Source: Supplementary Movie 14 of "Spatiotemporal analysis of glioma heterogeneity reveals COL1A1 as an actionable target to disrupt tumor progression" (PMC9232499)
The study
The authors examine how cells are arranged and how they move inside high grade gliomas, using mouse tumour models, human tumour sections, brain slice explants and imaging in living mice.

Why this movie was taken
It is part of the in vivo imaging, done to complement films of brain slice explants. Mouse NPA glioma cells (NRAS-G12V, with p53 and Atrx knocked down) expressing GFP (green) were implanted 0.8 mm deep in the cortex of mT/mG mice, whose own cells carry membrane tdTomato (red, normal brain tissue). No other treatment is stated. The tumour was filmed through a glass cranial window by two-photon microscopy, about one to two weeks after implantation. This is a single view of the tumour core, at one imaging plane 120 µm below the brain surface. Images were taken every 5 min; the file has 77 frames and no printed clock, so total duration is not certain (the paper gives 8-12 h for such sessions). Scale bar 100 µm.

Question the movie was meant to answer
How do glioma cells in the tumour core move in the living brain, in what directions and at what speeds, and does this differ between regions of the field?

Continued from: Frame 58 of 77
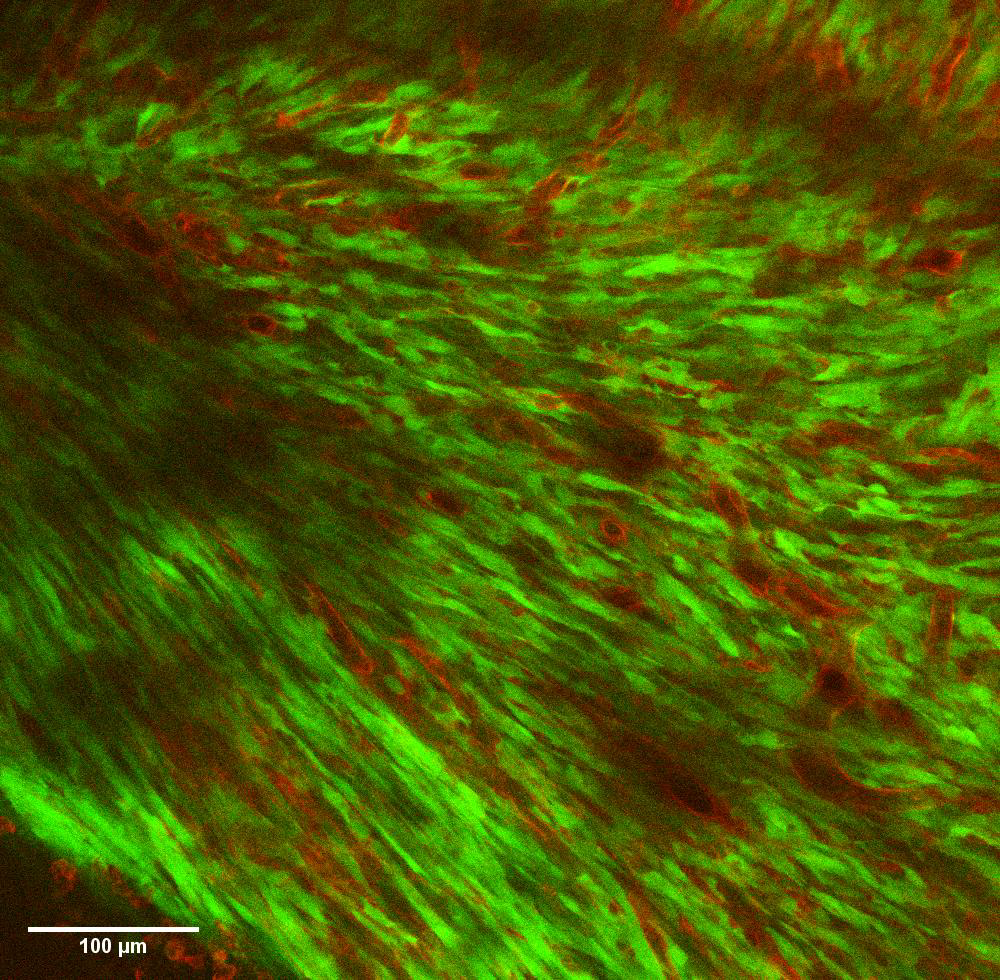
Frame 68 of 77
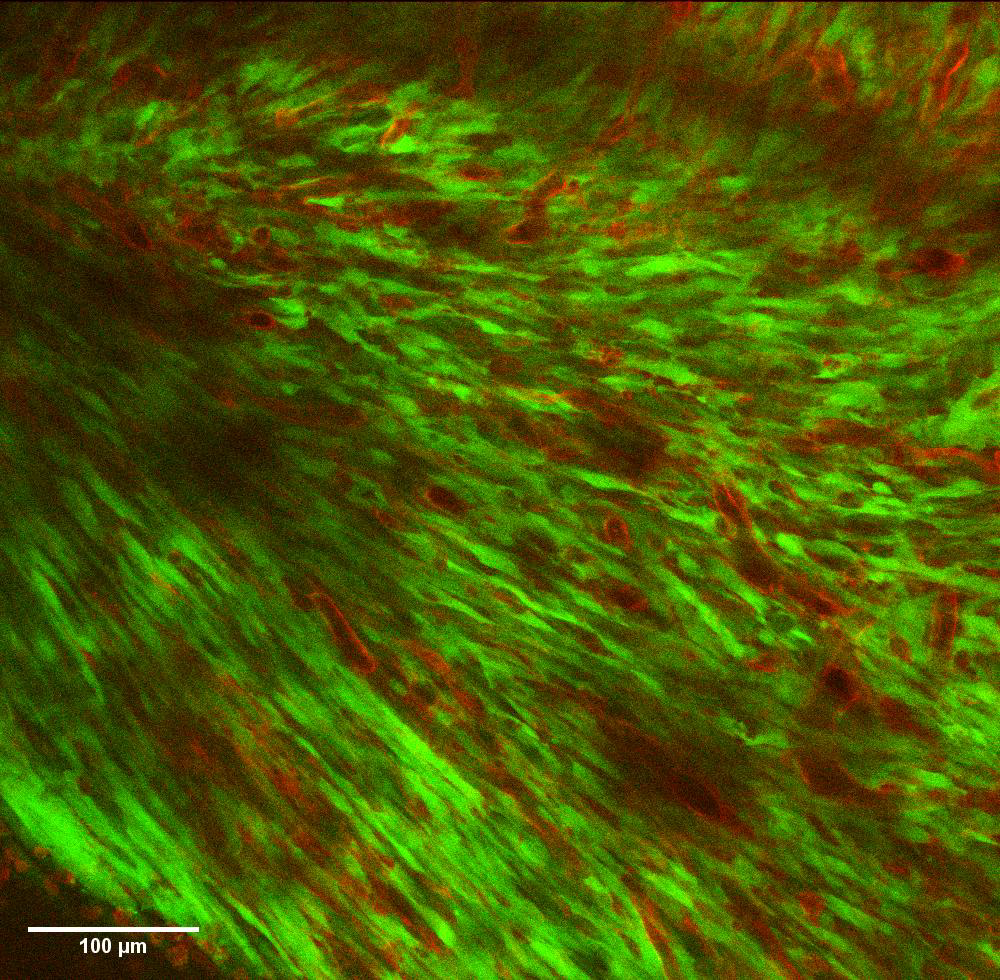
The glioma edge bulges back over the space beside it, by roughly 15 µm in the first half of these 50 minutes, and then recedes a little; host cells lying against it become partly enclosed by GFP cells. Tumour cells pushing outward could do this, but the earlier opening of the space makes a reversal of the depth shift at least as likely.

The core behind it keeps its organisation, and its best-marked cells are close to stationary. In the less aligned zone, a long GFP spindle beside the branching central vessels keeps its position and tilt to within a few micrometres of the vessel wall, and a nearby plump cell also stays put. Crowding and adhesion to neighbours may hold such cells in place, or they may be between bouts of movement. The dense bundle keeps its axis too; thin spindles become clearer at its far end, but the adjacent vessel wall sharpens as well, so depth shift may explain them.

A GFP cell becomes brighter against a small vessel in the less aligned zone and remains there, possibly gripping the perivascular surface; no approach path is visible.

A round host body, roughly 8–10 µm across, appears inside the tumour near its margin and stays in place for about 25 minutes before fading. It could be an infiltrating leukocyte or a small vessel in cross-section. The round host cells outside keep rearranging.

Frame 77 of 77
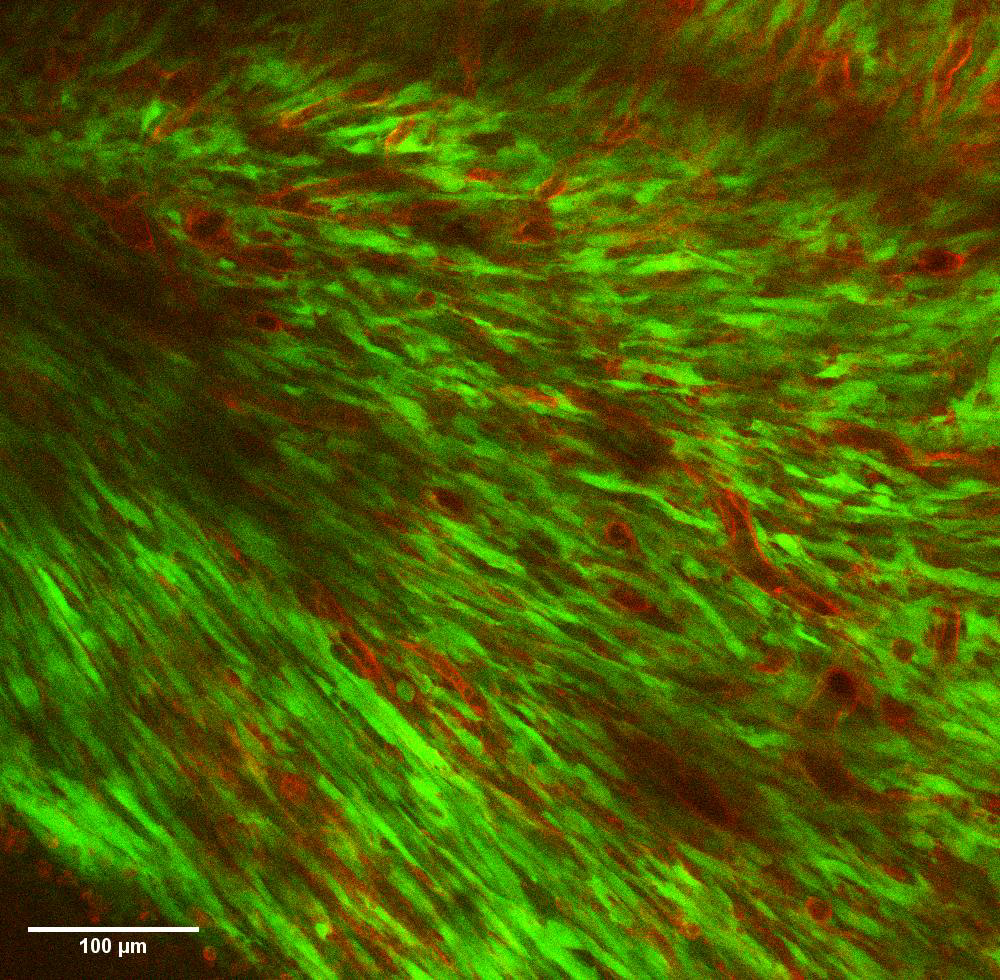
The glioma core ends close to how it began: spindle cells lie along their bundles, and marked cells barely travel. In the less aligned zone, the long GFP spindle and the plump cell beside the branching central vessels keep their places for another 45 minutes, so their low motility is sustained rather than a brief pause. GFP and tdTomato structures in much of the field shift together by a few micrometres per hour, which indicates tissue drift rather than migration. In the dense bundle, the small vessel's outline breaks up and bright spindles change beside it, again probably a depth shift.

A tdTomato patch that has lain among the bundle's spindles in earlier frames now shows as a distinct round host cell, roughly 15–20 µm across, and stays put for the whole interval. It is probably a resident macrophage or an infiltrating leukocyte; its long stay favours a settled cell over one just arriving. A smaller round GFP body beside the vessel, partly rimmed by tdTomato, also persists without dividing.

Regions clearly differ in alignment. In speed, only the strip by the tumour edge stood apart, and only earlier in the film, when it slid along its axis at about 7 µm/h; whether its cells crawled or were carried is not settled. Slow or opposing movement of single cells within the bundles remains possible, and would need denser tracking with drift correction.

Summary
The glioma core works as a crowded, aligned tissue threaded by host vessels. GFP spindle cells probably hold their axes through contact with neighbours and matrix, and their crowding probably restrains travel. By frame count the movie spans about 6.3 h. From the first frame, one region forms dense parallel bundles whose axis turns gradually into a zone of shorter, less aligned cells. This pattern survives to the end, although the local axis in parts of the bundle turns by up to about 15°, possibly because another depth is being viewed. The glioma strip along the tumour edge slid about 5–7 µm/h along its axis from about 45 to 140 min, while cells beside the bundle's small vessel and the central vessels hardly moved. A bright spindle below the central vessels shifted only 4–5 µm between 45 and 95 min, and a long spindle and a plump cell nearby stayed within a few micrometres from about 285 to 380 min. A cell-poor space opened beside the tumour, partly closed after about 285 min and opened again by the end. Round host cells kept rearranging in it, and a GFP cell there moved against the margin between 190 and 235 min. One possible division was seen at 5–20 min but not confirmed. Vessel outlines changed within minutes, so the plane shifted in depth, and cells appearing or vanishing are not evidence of migration.

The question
The movie answers the question partly. Frames 1, 10, 39, 58 and 77 clearly show regional differences in alignment, so the likely axis of movement differs across the field. Frames 10–29 also show a difference in displacement: the edge strip moved as a group, one way along its axis and away from the branching vessels, while the bundle interior and the less aligned zone showed no comparable net movement. A rounded cell in the strip was carried along at the same pace. Crawling cells would explain this, but drift of the edge with its host tissue is not excluded. In the first 45 min the whole bundle slipped in the same direction, and slender host structures appeared to shift with it. In the last two hours, tumour and host structures drifted together by a few micrometres per hour, so those movements are not migration. Densely seeded NPA cells in culture average about 12 µm/h (PMC11095212), and most net movement here is slower. Regional averages can hide opposing streams, so drift-corrected tracking of single cells is needed.

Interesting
First, slender host structures in the dense bundle, some of them vessels, run parallel to the glioma spindles (frames 39–77). Vessels or matrix may guide the cells, or the tumour may align the vessels. The shared axis is clear but its cause is unknown. Collagenase breaks up such aligned streams in culture (PMC11095212); vessel and collagen labelling in three dimensions before and after collagenase could test this in the brain.

Second, round host cells occupy the space beside the tumour, where a teardrop-shaped GFP cell appears at frame 38, reaches the margin and keeps sliding along it until frame 50. It may be a tumour cell reattaching or a phagocyte carrying GFP. Confidence in its identity is low. Leukocyte reporters, intravascular dye and faster volume imaging could identify the cells and the space.

Third, a rounded GFP cell near the central vessels keeps a dark slit and then a hole, later containing tdTomato membrane, from about frame 27 to 48 without dividing. It may surround a host process or have taken up host material, and a stalled division is less likely. A small GFP body beside the bundle's vessel, dim around frames 62–66 but otherwise visible from 56 to 77, shows the reverse arrangement, with a partial tdTomato rim; it might be a dying cell wrapped by a host phagocyte. Confidence is low in both, because overlapping depths could look the same. A DNA label, a microglial label and a caspase reporter would test them.

